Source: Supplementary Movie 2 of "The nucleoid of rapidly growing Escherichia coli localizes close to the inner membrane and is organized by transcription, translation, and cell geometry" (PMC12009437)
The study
The authors use super-resolution imaging of fixed cells and live-cell imaging to examine how the E. coli chromosome (nucleoid) is arranged inside the cell, during unperturbed growth and under drugs that block individual biosynthetic processes.

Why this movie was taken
It is a live-cell view of untreated cells, alongside the fixed-cell images. The E. coli MG1655 cells carry two chromosomal fusions: HU-α-mScarlet-I, a nucleoid-associated protein that marks the nucleoid (red), and MreBsw-sfGFP, a membrane-associated cytoskeletal protein of the cell-wall elongation machinery (cyan). Cells were immobilized on agar pads and filmed by confocal microscopy at room temperature; the series was denoised and bleach-corrected. The layout is a 5 × 5 grid of separate fields, each with one or a few cells; the cell outline is not labelled. The printed clock runs from 0 to 495 s over 100 frames, about 5 s apart. Scale bar 2 µm. The growth medium is not stated for this movie.

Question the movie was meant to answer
How do the shape and position of the nucleoid behave over seconds to minutes in living cells, and how does the MreB signal relate to them?

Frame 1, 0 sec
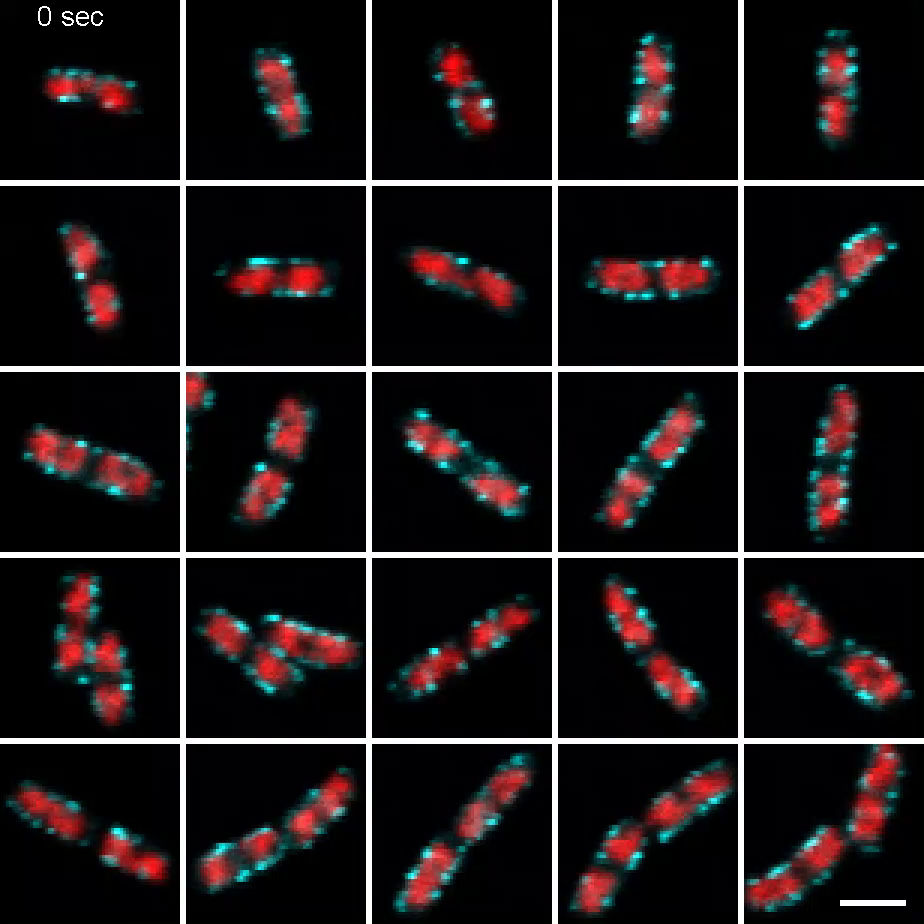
These E. coli cells keep their chromosome, with no surrounding membrane, as a compact nucleoid in the cytoplasm, marked here by the DNA-binding protein HU-α. Supercoiling, DNA-binding proteins and crowding condense it, while transcription, and possibly the coupled insertion of membrane proteins (transertion), may pull it outward. MreB forms short filaments on the inner membrane that guide wall synthesis along the cylinder; in other work they travel around the circumference, driven by that synthesis, at roughly 10 to 15 nm per second on agarose pads, more slowly when cooler (PMC7719821). The movie asks whether the nucleoid holds its shape and position over about eight minutes, and whether it follows MreB.

The untreated population spans much of the cell cycle. Short cells carry one bilobed or two closely spaced nucleoids, while the longest carry paired lobes on either side of a DNA-poor midcell, consistent with segregated sister chromosomes, some probably in cells near division. At least one pair already meets at an angle, with its facing ends slightly offset, as newly separated daughters would. The DNA fills much of the cell width, with uneven density; two nucleoids, in different cells, enclose a DNA-poor centre. MreB sits in discrete patches mainly along the side walls, flanking the nucleoids and sometimes overlapping them in projection, with less at many poles. At this resolution, such closeness does not show contact, and a single frame cannot reveal motion.

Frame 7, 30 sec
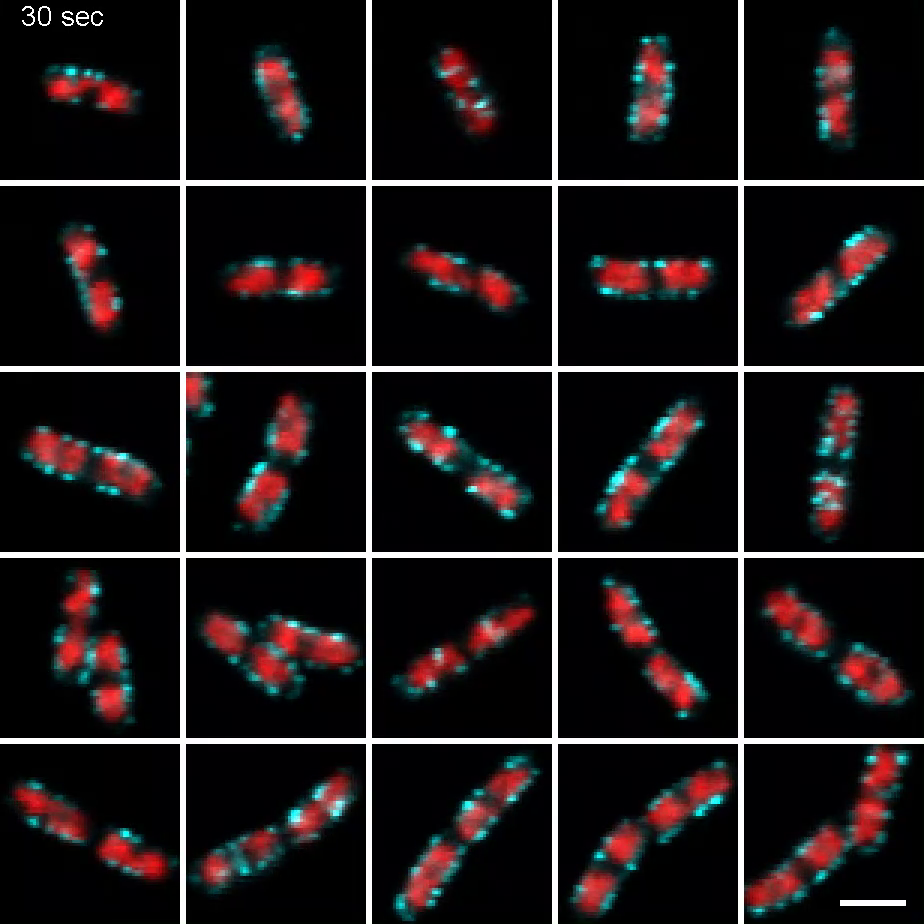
Over 30 seconds, the chromosomes hold their large-scale arrangement while the MreB pattern around them turns over. The HU-α pattern at 30 seconds is still almost the same as before (correlation about 0.95), whereas the MreB pattern has lost roughly half its similarity (about 0.5). Each nucleoid keeps its lobes, and DNA-poor midcells stay clear, so sister chromosomes neither merge nor measurably separate within this interval. Density within lobes shifts slightly; the clearest nucleoid with a DNA-poor centre still has it, but less ring-like. This could be local chromatin motion or a small change in focus.

Some MreB patches brighten, fade or shift along the side walls within 5 to 10 seconds, but most of the pattern takes about half a minute to be replaced, and some regions, such as one flank near a pole, stay enriched. At the speeds reported elsewhere, a filament would travel a few hundred nanometres in 30 seconds, enough to leave the optical section, so circumferential movement alone could produce this turnover. In a few cells MreB now lies across the nucleoid in short transverse bands, as expected for circumferential filaments, but probably seen because focus has drifted toward the cell's upper or lower membrane. The nucleoid lobes do not visibly follow individual patches.

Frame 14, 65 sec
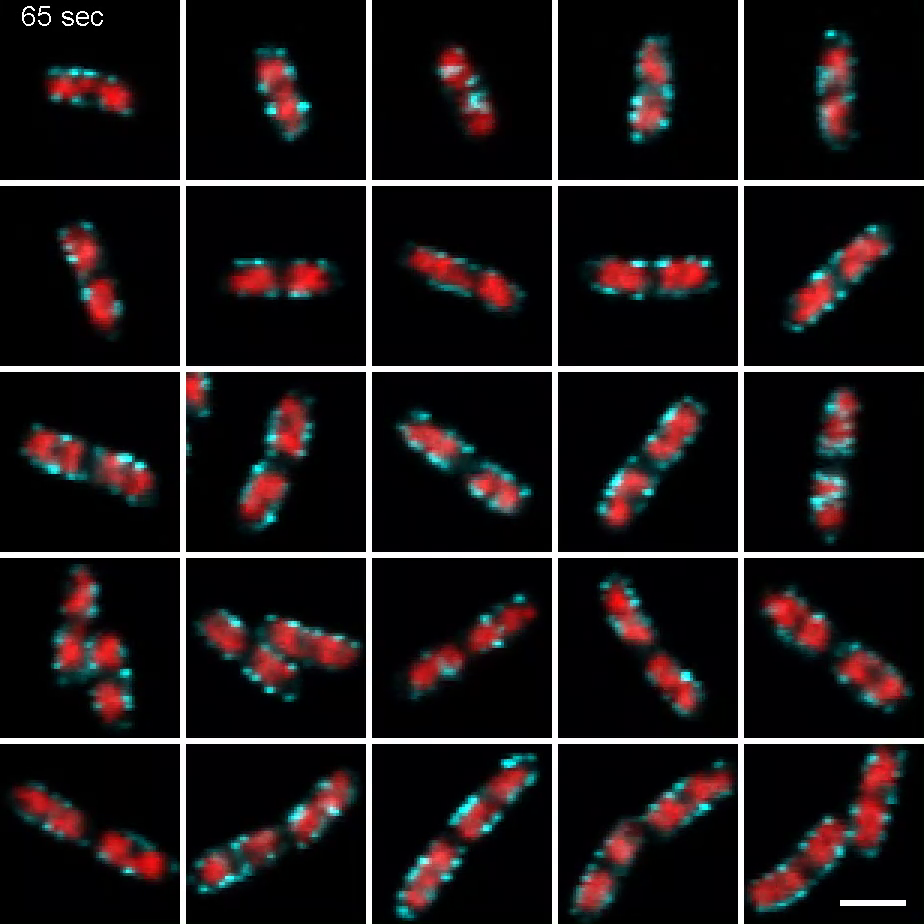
Within most cells the nucleoids keep their lobes and spacing for another 35 seconds, and DNA-poor midcells stay open. That argues against rapid cell-scale rearrangement, while leaving slow segregation or growth undetectable over this interval. Local HU-α density still shifts within lobes, and the DNA-poor centre noted earlier persists, so it is probably not momentary noise.

One pair does move as whole bodies. The two cells that met at an angle at the start slide slowly past each other, the overlap of their facing ends growing from about 0.3 to 0.55 µm by 60 seconds while the angle between them narrows. Each keeps its own nucleoids, so this is probably two daughters settling toward a side-by-side position, not chromosome segregation. Other work finds such sliding in nearly all E. coli daughters after the first division on agar (PMC2818839).

MreB turnover is uneven. In one cell, the enriched flank near a pole resolves by about 40 seconds into a compact bright spot that remains there to 65 seconds, while weaker patches nearby change. A paused filament could explain this, but so could a filament moving around the circumference and seen edge-on, or successive filaments crossing the same place. Elsewhere, MreB builds up near one pole of a long cell, without an obvious change in the adjacent nucleoid.

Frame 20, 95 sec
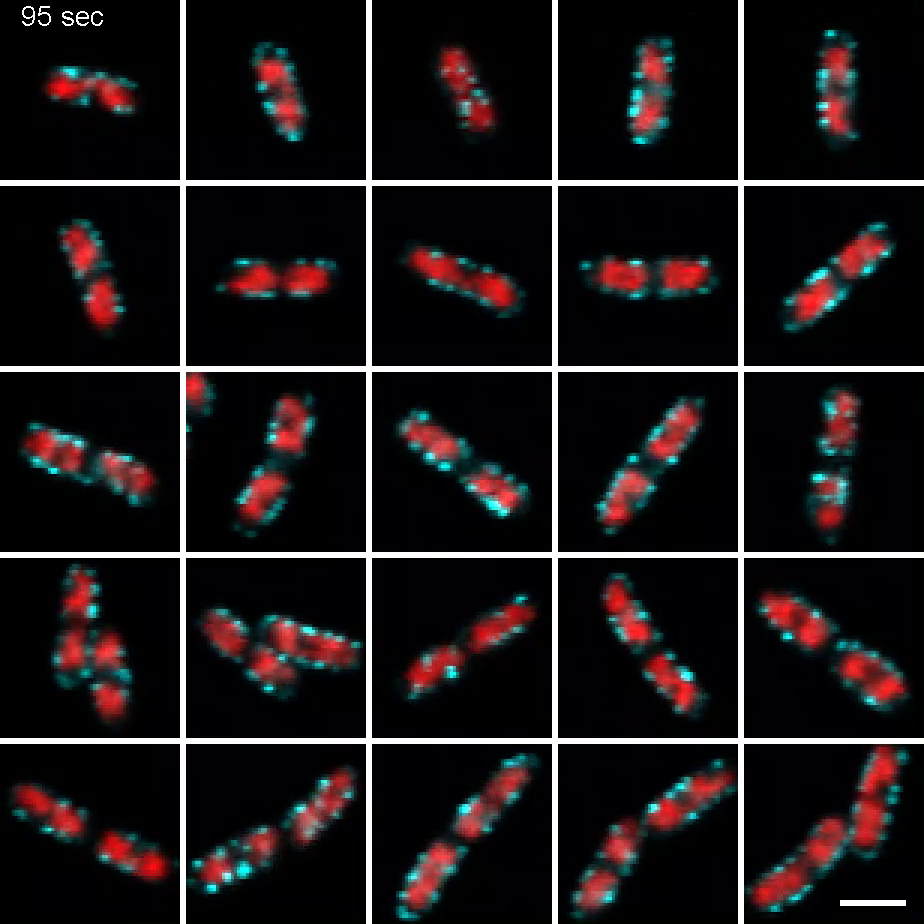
The chromosomes again keep their arrangement while the envelope-bound MreB reorganizes, so MreB turnover over about 30 seconds does not produce visible cell-scale nucleoid movement. Sister nucleoids stay apart across clear midcells. Within one long cell, both nucleoids keep DNA-poor regions between or inside their lobes as HU-α density around them shifts modestly, consistent with local chromatin fluctuation, though small focus changes could contribute.

The compact MreB spot near one pole varies in brightness but stays put, now for about 55 seconds. A single filament crossing the cell edge at typical speeds becomes less likely, though movement may be slower at room temperature; a stalled filament or repeated crossings remain possible. Elsewhere, MreB brightens at the midcell-facing end of a nucleoid and appears over another, while the nearby lobes hold their places. The transverse bands seen earlier break up and leave more signal at the sides, which could reflect filaments moving around the circumference or a shifted focal plane.

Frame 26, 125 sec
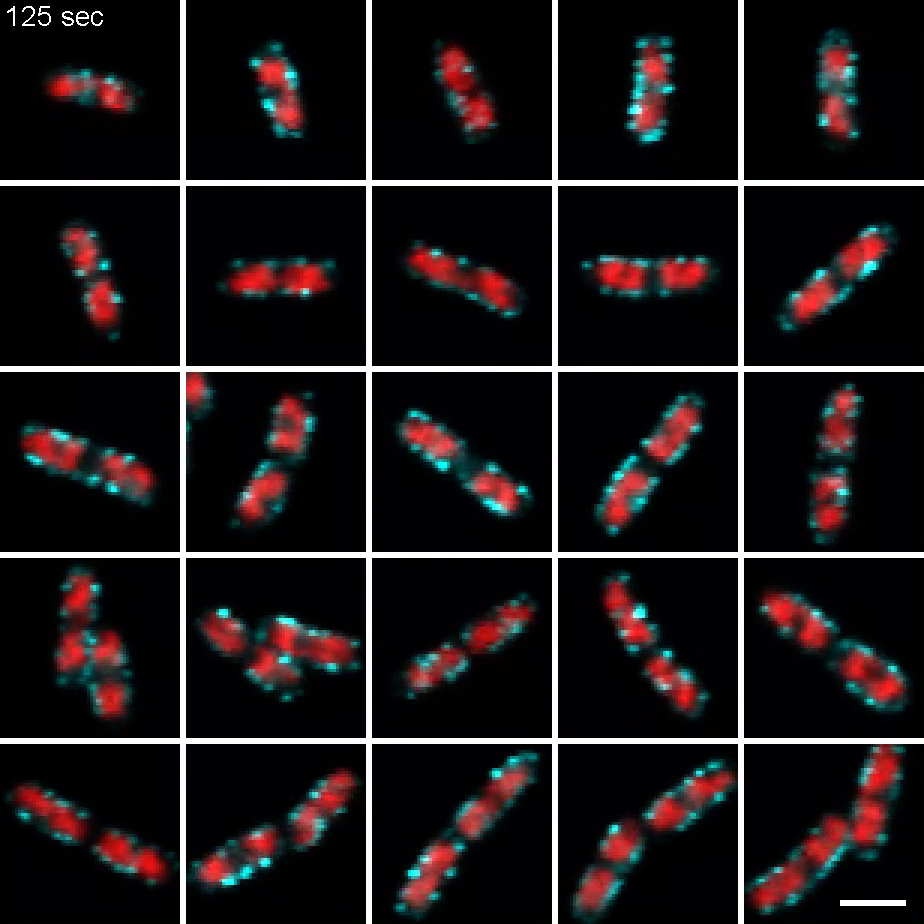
The nucleoids keep their lobes and positions for another 30 seconds while MreB is redistributed beside them, so over two minutes the chromosome's large-scale form outlasts individual MreB patches. In one long cell, the MreB bands across the midcell-facing half of one nucleoid thin out, leaving a patch mainly at one side and two DNA lobes easier to distinguish. The lobes were probably there all along: losing the overlying signal, or a small focus shift, would unmask them.

MreB patches at midcell-facing nucleoid ends fade in other cells, and those ends stay put, which argues against an individual patch holding a lobe in place. One cell loses a patch beside one nucleoid and gains a bright one beside its sister, at an indentation between lobes. That indentation was already present, so the new patch did not create it. MreB may have more room beside less DNA, but one coincidence cannot establish exclusion. Another nucleoid's DNA-poor centre still persists, supporting a lasting internal gap.

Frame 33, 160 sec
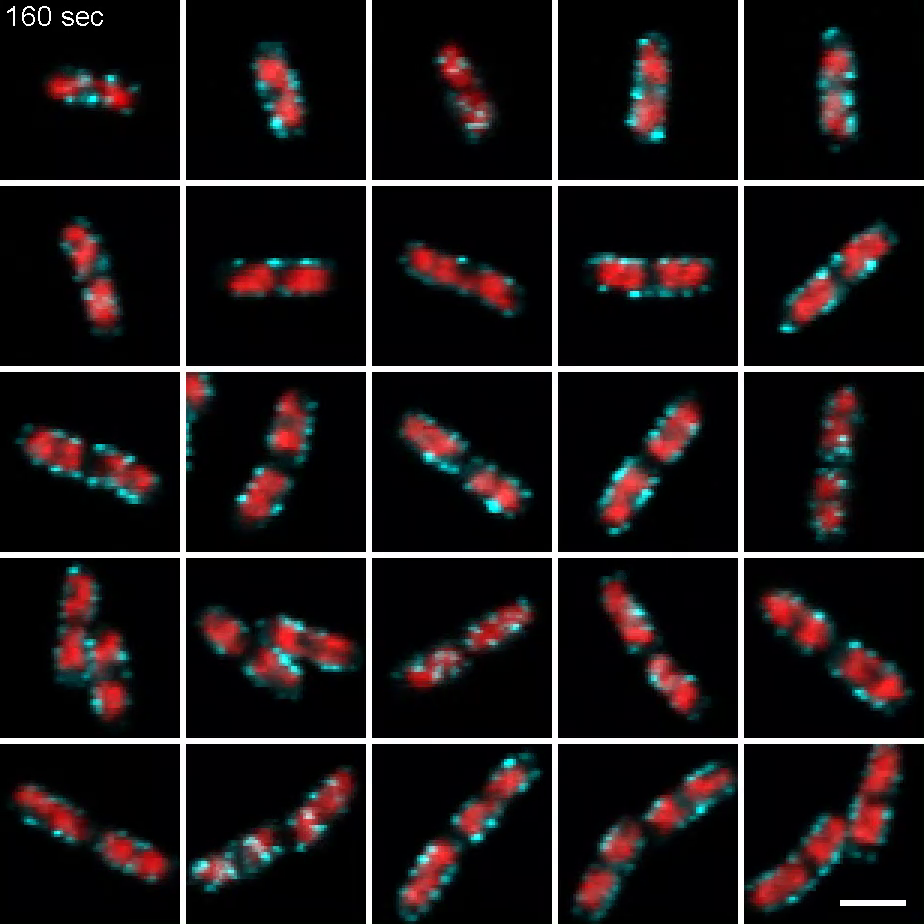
The chromosomes keep their cell-scale arrangement for another 35 seconds, with sister nucleoids still apart across DNA-poor midcells, while MreB turns over around them. In several cells, MreB builds up over the nucleoids as short bands, many running across the cell, in one long cell crossing both nucleoids. This is the orientation expected of filaments following the circumference. HU-α looks patchier beneath them, so the section has probably moved toward the upper or lower membrane and cuts the nucleoid's edge; the chromosome need not have fragmented. Another long cell shows the converse: MreB lines its sides more clearly and two lobes stand out in one nucleoid.

The bright MreB patch at a nucleoid's indentation lasts to about 150 seconds, then fades by 160, when the indentation is also harder to see. DNA could have relaxed into that space, but MreB appears over the sister nucleoid at the same time, making a focus change the likelier explanation. The persistent DNA-poor centre elsewhere remains, though less sharply ringed.

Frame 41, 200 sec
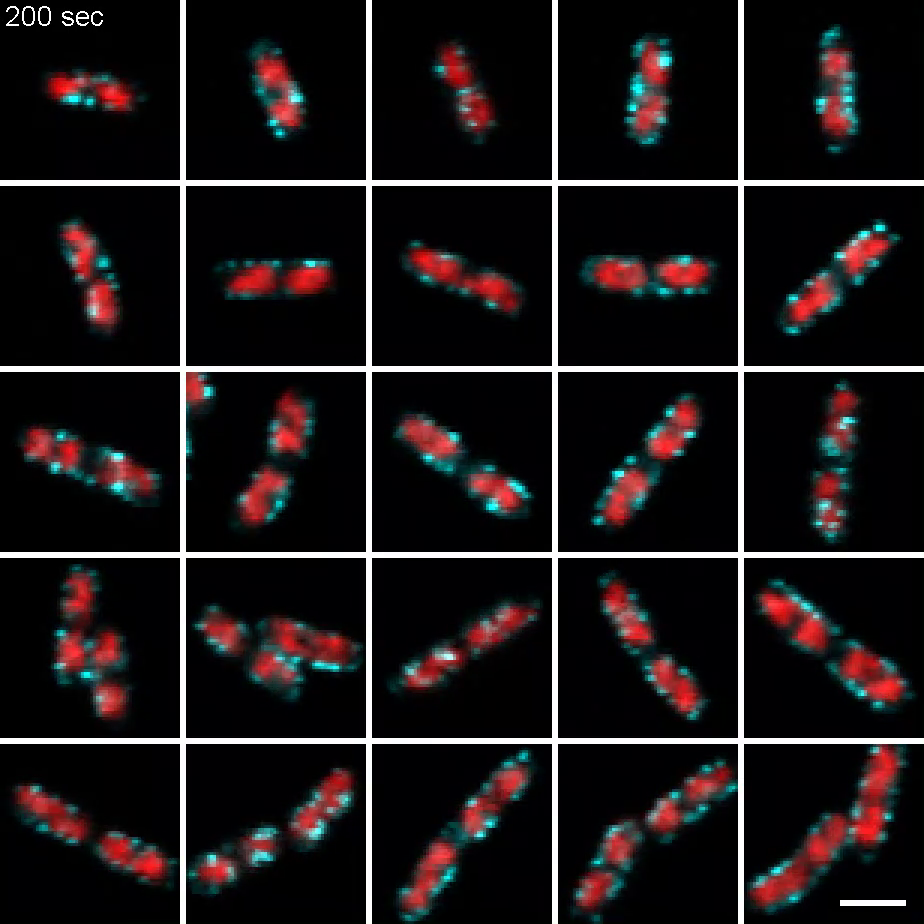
The nucleoids again keep their lobes and clear midcells while MreB redistributes, but slow movement has now added up. In several longer cells the sister nucleoids lie about 0.15 to 0.2 µm further apart than at the start, too little to see from one interval to the next. The DNA is being carried or pushed apart along the cell, as expected in growing cells, rather than held at fixed positions.

Changes in HU-α texture prove reversible. In one long cell whose DNA looked patchy at 160 seconds, the HU-α signal becomes more continuous as a bright MreB spot appears over one nucleoid from about 185 seconds. This supports the earlier reading that the section had cut the nucleoid's edge, not that the chromosome had fragmented.

MreB also builds up over one nucleoid of another long cell, brightest around 170 to 175 seconds, then disperses by about 190, leaving weaker patches mainly along the sides. The sister lobes show no step in position, so a local accumulation lasting tens of seconds does not visibly drag the DNA. In a third cell, MreB forms a nearly continuous row beside a two-lobed nucleoid and passes the gap between lobes without filling it. Membrane filaments therefore need not follow the DNA's contour, though a sharper midplane section probably contributes to this view.

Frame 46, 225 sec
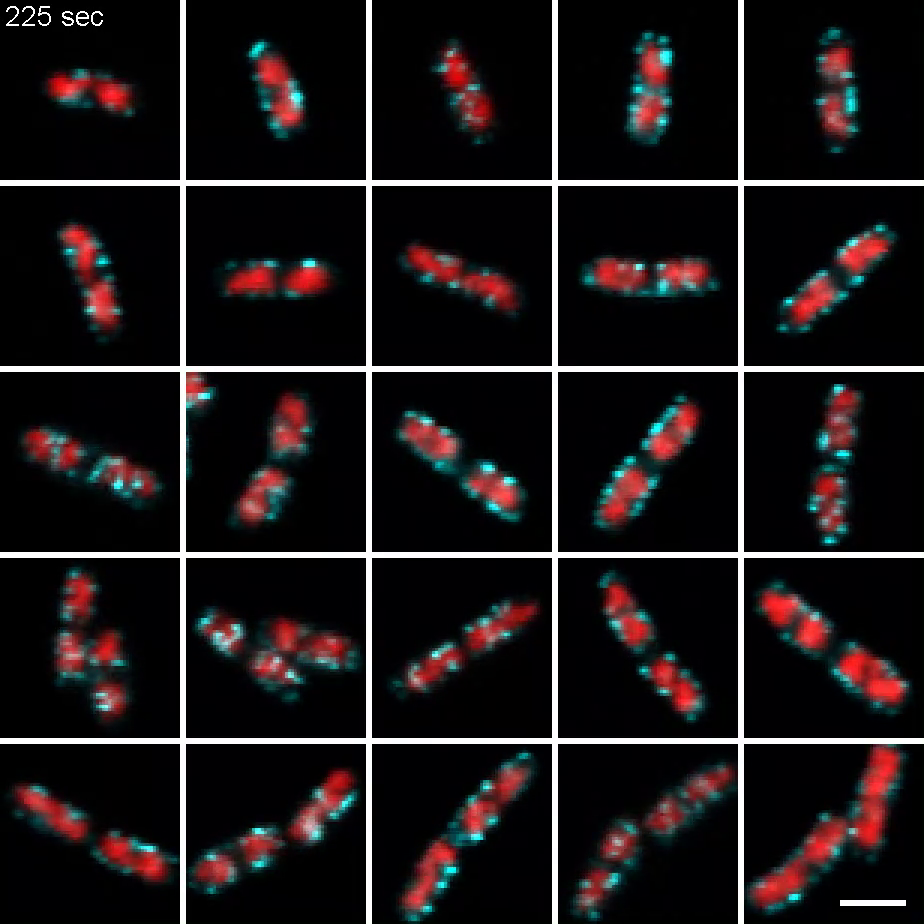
The chromosomes keep their lobes and spacing for another 25 seconds, with sister nucleoids still apart, while MreB patches keep redistributing. In one long cell, MreB overlying both nucleoids gives way to patches along the sides, and each nucleoid resolves into two lobes, one clearly by about 215 seconds and the other by 225. The lobes probably predate this: a section nearer midplane would reveal them, so two new splits need not have occurred.

The row of MreB beside the two-lobed nucleoid thins by 225 seconds, yet the gap between its lobes stays open. That row was therefore not needed to hold the lobes apart over these seconds.

In another cell, HU-α dims and turns patchy across all its nucleoids between 215 and 220 seconds as MreB appears over them. So abrupt and cell-wide a change is better explained by focus nearing the upper or lower membrane than by chromosome fragmentation or HU-α release.

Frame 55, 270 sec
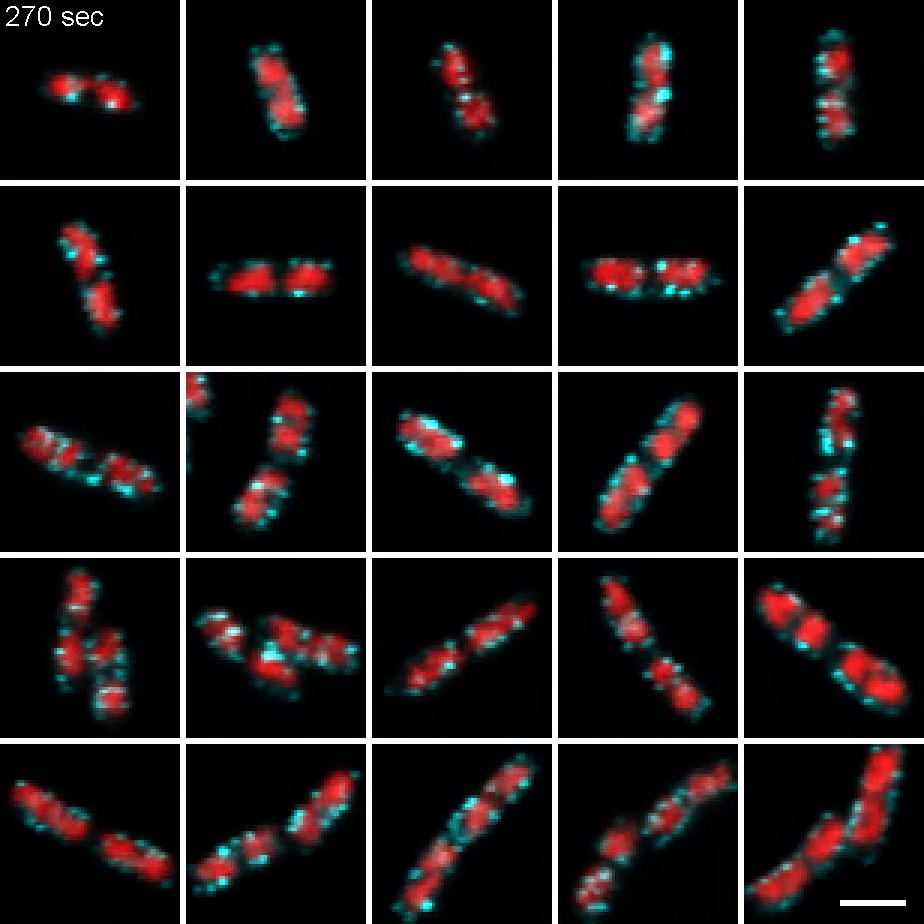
Clear midcells still separate sister nucleoids, and each nucleoid keeps its lobes while MreB continues to turn over around it. Over the 270 seconds so far, however, the sisters have moved apart in most cells, typically by 3 to 4 percent of their spacing and by up to about 0.3 µm, steadily rather than in steps. Such gradual separation fits chromosomes segregating as cells grow, and it does not track any one MreB gathering.

In the cell whose HU-α had dimmed, the DNA partly recovers into compact, brighter lobes by 270 seconds, supporting a focus change over fragmentation or HU-α release. One end nucleoid still looks patchy beneath MreB bands while its neighbour is smooth, so this curved cell is probably tilted, with different depths sampled along its length.

In another long cell, a dense MreB accumulation over one nucleoid disperses between about 240 and 255 seconds without the DNA visibly shifting. Elsewhere, MreB builds up along one flank of a sister nucleoid from about 240 seconds and remains bright there at 270, but the adjacent DNA neither retreats nor follows. MreB may be clustering where wall synthesis is locally active, though filaments crossing this edge in succession would look similar.

